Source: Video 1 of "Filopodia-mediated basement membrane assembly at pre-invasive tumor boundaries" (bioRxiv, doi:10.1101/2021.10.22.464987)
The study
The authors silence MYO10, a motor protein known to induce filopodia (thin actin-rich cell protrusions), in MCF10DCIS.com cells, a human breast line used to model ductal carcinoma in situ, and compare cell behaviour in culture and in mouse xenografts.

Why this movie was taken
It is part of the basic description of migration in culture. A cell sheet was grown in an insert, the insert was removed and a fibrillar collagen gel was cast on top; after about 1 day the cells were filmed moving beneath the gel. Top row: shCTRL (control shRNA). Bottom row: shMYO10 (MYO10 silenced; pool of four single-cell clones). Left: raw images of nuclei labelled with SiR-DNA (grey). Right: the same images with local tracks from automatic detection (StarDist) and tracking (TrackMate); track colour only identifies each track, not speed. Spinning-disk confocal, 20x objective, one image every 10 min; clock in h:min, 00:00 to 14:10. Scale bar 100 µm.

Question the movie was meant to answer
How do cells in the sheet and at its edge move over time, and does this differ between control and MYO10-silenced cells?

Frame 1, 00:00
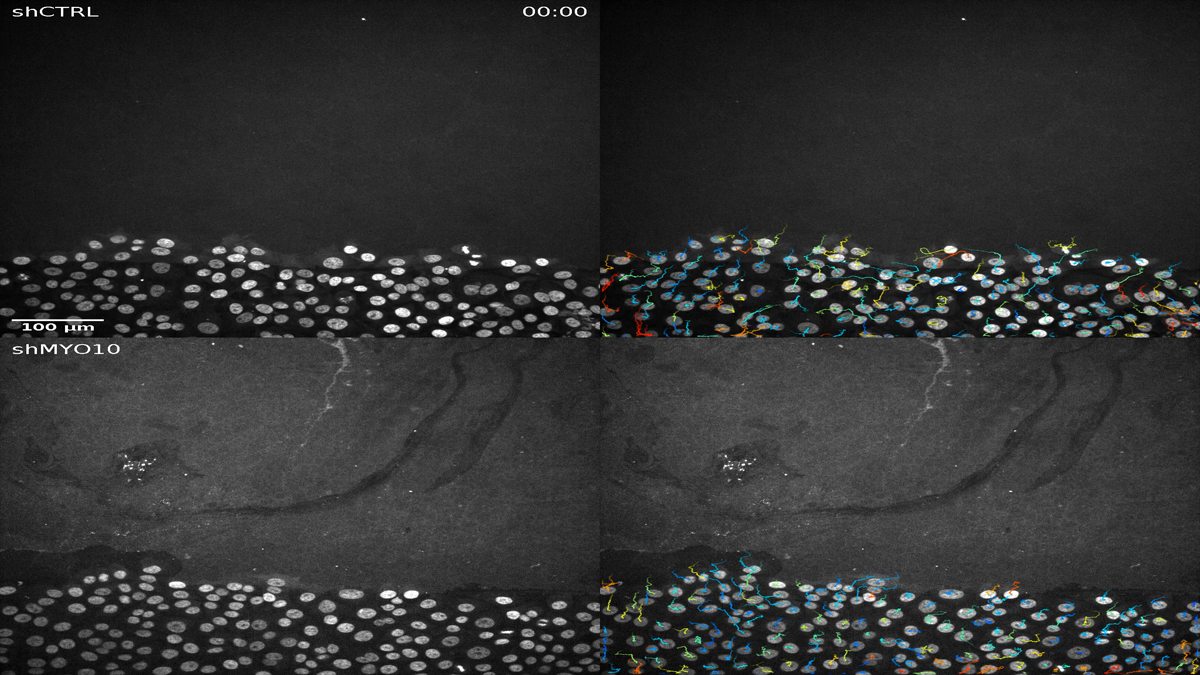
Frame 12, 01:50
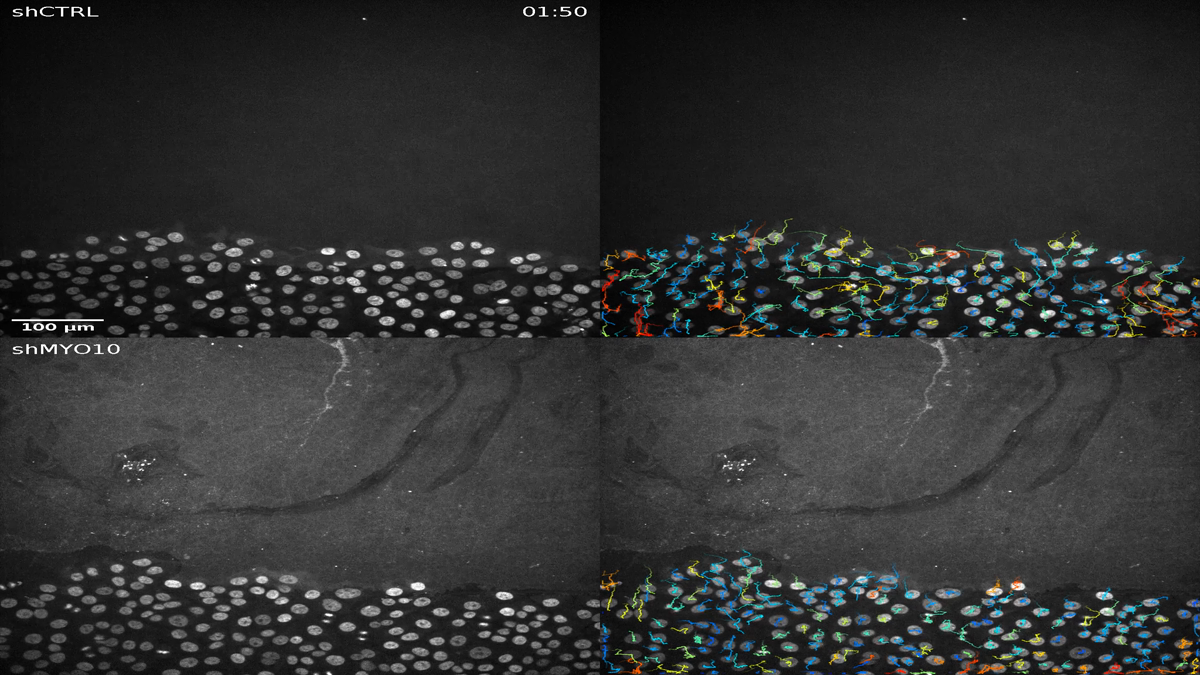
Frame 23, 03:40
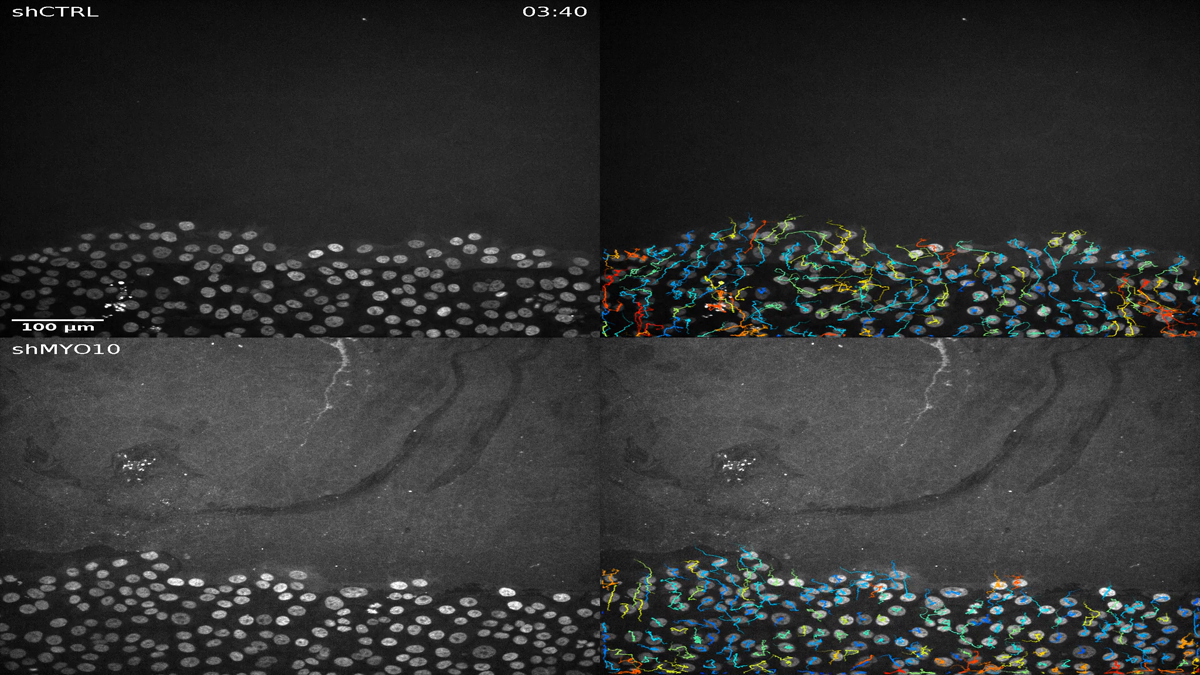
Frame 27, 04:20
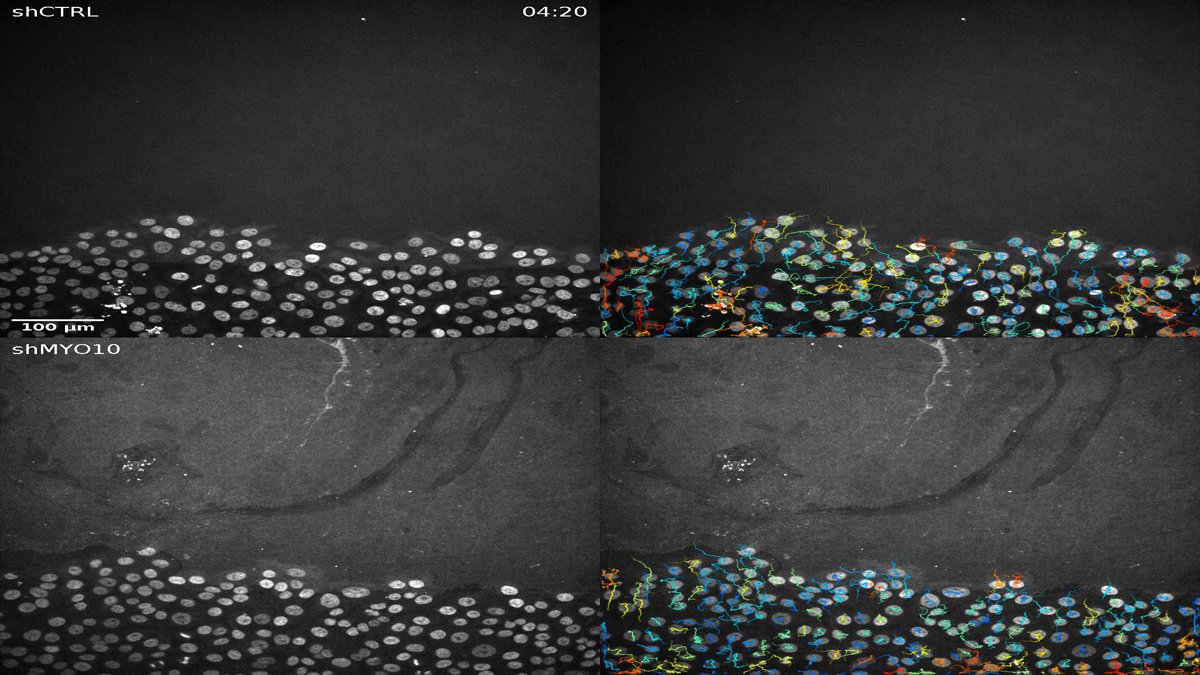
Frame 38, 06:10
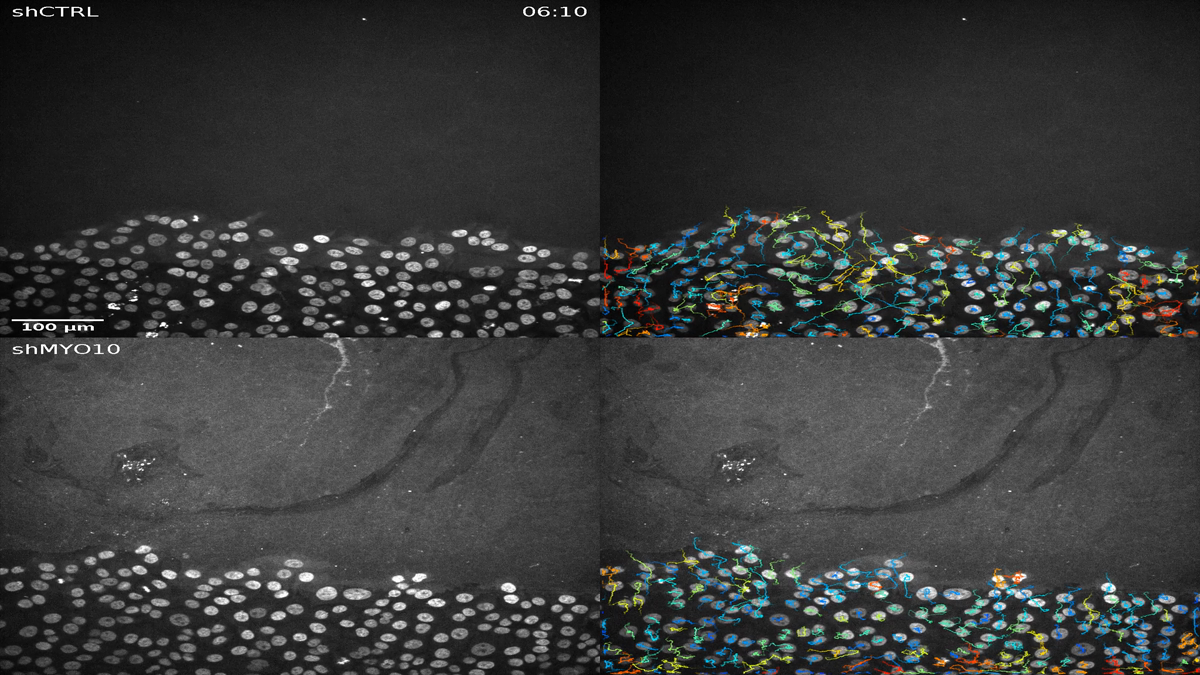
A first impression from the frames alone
Cell motility and front advance are uncoupled between the two sheets. Measured in the notes: median two-hour displacement is about 12.5 µm in control and 8.6 µm in silenced cells, yet the fronts gain about 76 and 73 µm, and the share of movement directed into the gap is the same. Initially adjacent control nuclei also separate more. Inference: sheet expansion, through growth, crowding and shared edge traction, may set front position, while MYO10-dependent probing mainly sets how fast cells rearrange, as if the silenced sheet were more solid-like. Unequal density and substrate, with one field each, could produce the same pattern.

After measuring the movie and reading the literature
Slower MYO10-poor cells, nearly unchanged sheet edge
In this single pair of fields, breast cancer cells lacking MYO10 move about a third less and swap neighbours less than controls, while their sheet edge advances between the same and about a fifth less; edge advance is less affected than motility, but independence is not shown.

There is one field per condition, and no replicate, matched-matrix, division-block or rescue test can be run on this movie. What follows describes two fields.

The first reader saw that MYO10-silenced cells move less than controls although the two sheets gain similar ground. I re-segmented and re-tracked the nuclei after undoing the vertical squeeze of the video.

The motility difference is real. Over two hours a control nucleus moves 12.2 um and a silenced one 8.1 um. Of 230 silenced nuclei, 200 are slower than the control median, and all seven silenced strips are slower than every control strip. It holds in the well-sampled local-density classes, though not in the densest, poorly sampled one. Silenced cells lose fewer neighbour contacts, 27% against 42% in eight hours. Lower speed and MSD are already in the paper's Fig. 1C.

The front result is softer. My best, overlay-checked estimate gives silenced-to-control ratios of 0.82 to 1.03 depending on how the edge is binned; none excludes equality, and none excludes a drop of a fifth. Earlier versions erred through debris and a missed tip nucleus, so the measure is delicate. Two results speak against uncoupling: edge cells are about 20% slower forward, and edge cells followed for nearly the whole movie gain 55 against 69 um.

The movie adds a depth pattern. The forward-speed ratio is 0.82 at the edge and 0.49 beyond 100 um, and this is not a border effect. Silenced motion is also somewhat more shared with neighbours at matched total displacement, but contact loss is then the same. 'Solid-like' is therefore too strong.

Seen: slower, less rearranging cells, with the larger deficit behind the edge. Untested: that MYO10 causes the depth pattern, or that growth, crowding or traction sets the front. Growth rates are equal in the paper (Fig. S3B), which permits a growth account without testing it. The silenced sheet also faces an uneven, partly cleared matrix.

The nearest paper, on MYO10 knockdown in HeLa and COS7, reports slower wound closure, which counts against an unaffected edge. Mismatches between cell motion and edge advance are known for MOB4 and NudCL2, and edge speed independent of the interior is known in MDCK sheets. What remains new is small: a depth-graded deficit in one field pair. The authors' 30 fields per condition could settle it by measuring front position and depth-resolved speed.

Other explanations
1) Front and motility fall together and one field cannot show it. For: edge cells 20% slower; at 20 bins P(front ratio <=0.66) = 0.07; P(<=0.8) = 0.04 to 0.43. Against: P(<=0.66) <=0.01 at 8-15 bins, ignoring variation between fields. About 0.25.
2) Field differences. For: uneven, partly cleared matrix ahead of the silenced sheet; denser deep silenced cells (neighbours 6.36 vs 5.59). Against: front 100 um matched (1562 vs 1608 per mm2); slowing survives density matching in the well-sampled classes. About 0.15, higher for the depth pattern than for overall speed.
3) Growth sets the front. For: equal growth rate in the paper (Fig. S3B); net gain above a line not lower in silenced (34 vs 20, a check, noisy). Not tested. About 0.05 as sole cause.
4) Tracking or display artefact for the motility gap: drift excluded, effect stable in time. Very unlikely.

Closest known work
Nearest: PMC12495483 (opened, passages): MYO10 knockdown in HeLa and COS7 slows wound closure (and growth). Same gene; it counts against an unaffected edge; no tracking within the sheet. PMC12884785 (opened, passages): MOB4 loss in MCF10A raises collective migration yet slightly reduces wound closure; a motility/edge mismatch, other gene and direction. PMC7360774 (opened, passages): NudCL2 loss speeds single cells but not wound closure. PMC7498264 (opened, passages): MDCK edge speed does not depend on tissue size or density while the interior varies. PMC4208362 (opened, passages): short-time front data cannot separate motility from growth. PMC11490479 (opened, passages): model where motility sets invasion of one cell type into another, not a free edge. Left as new: only the depth-graded deficit and the milder front effect in a MYO10-silenced breast sheet, from one field pair.

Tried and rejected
Unfiltered front: a debris clump in the silenced gap gave a false 171-um tip advance. Tracked, filtered front: missed a bright silenced tip nucleus at the end. Untracked front: counted gel specks in silenced frame 1. A check fixes all three with a hand-set cut-off for the specks, chosen from the overlay. Sheet areas and whole densities in a check, depths in a check used a wrong vertical offset; corrected depths 158 and 160 um. Net-gain estimate too noisy. Video 3 edges all advance but are mixed or control-only.

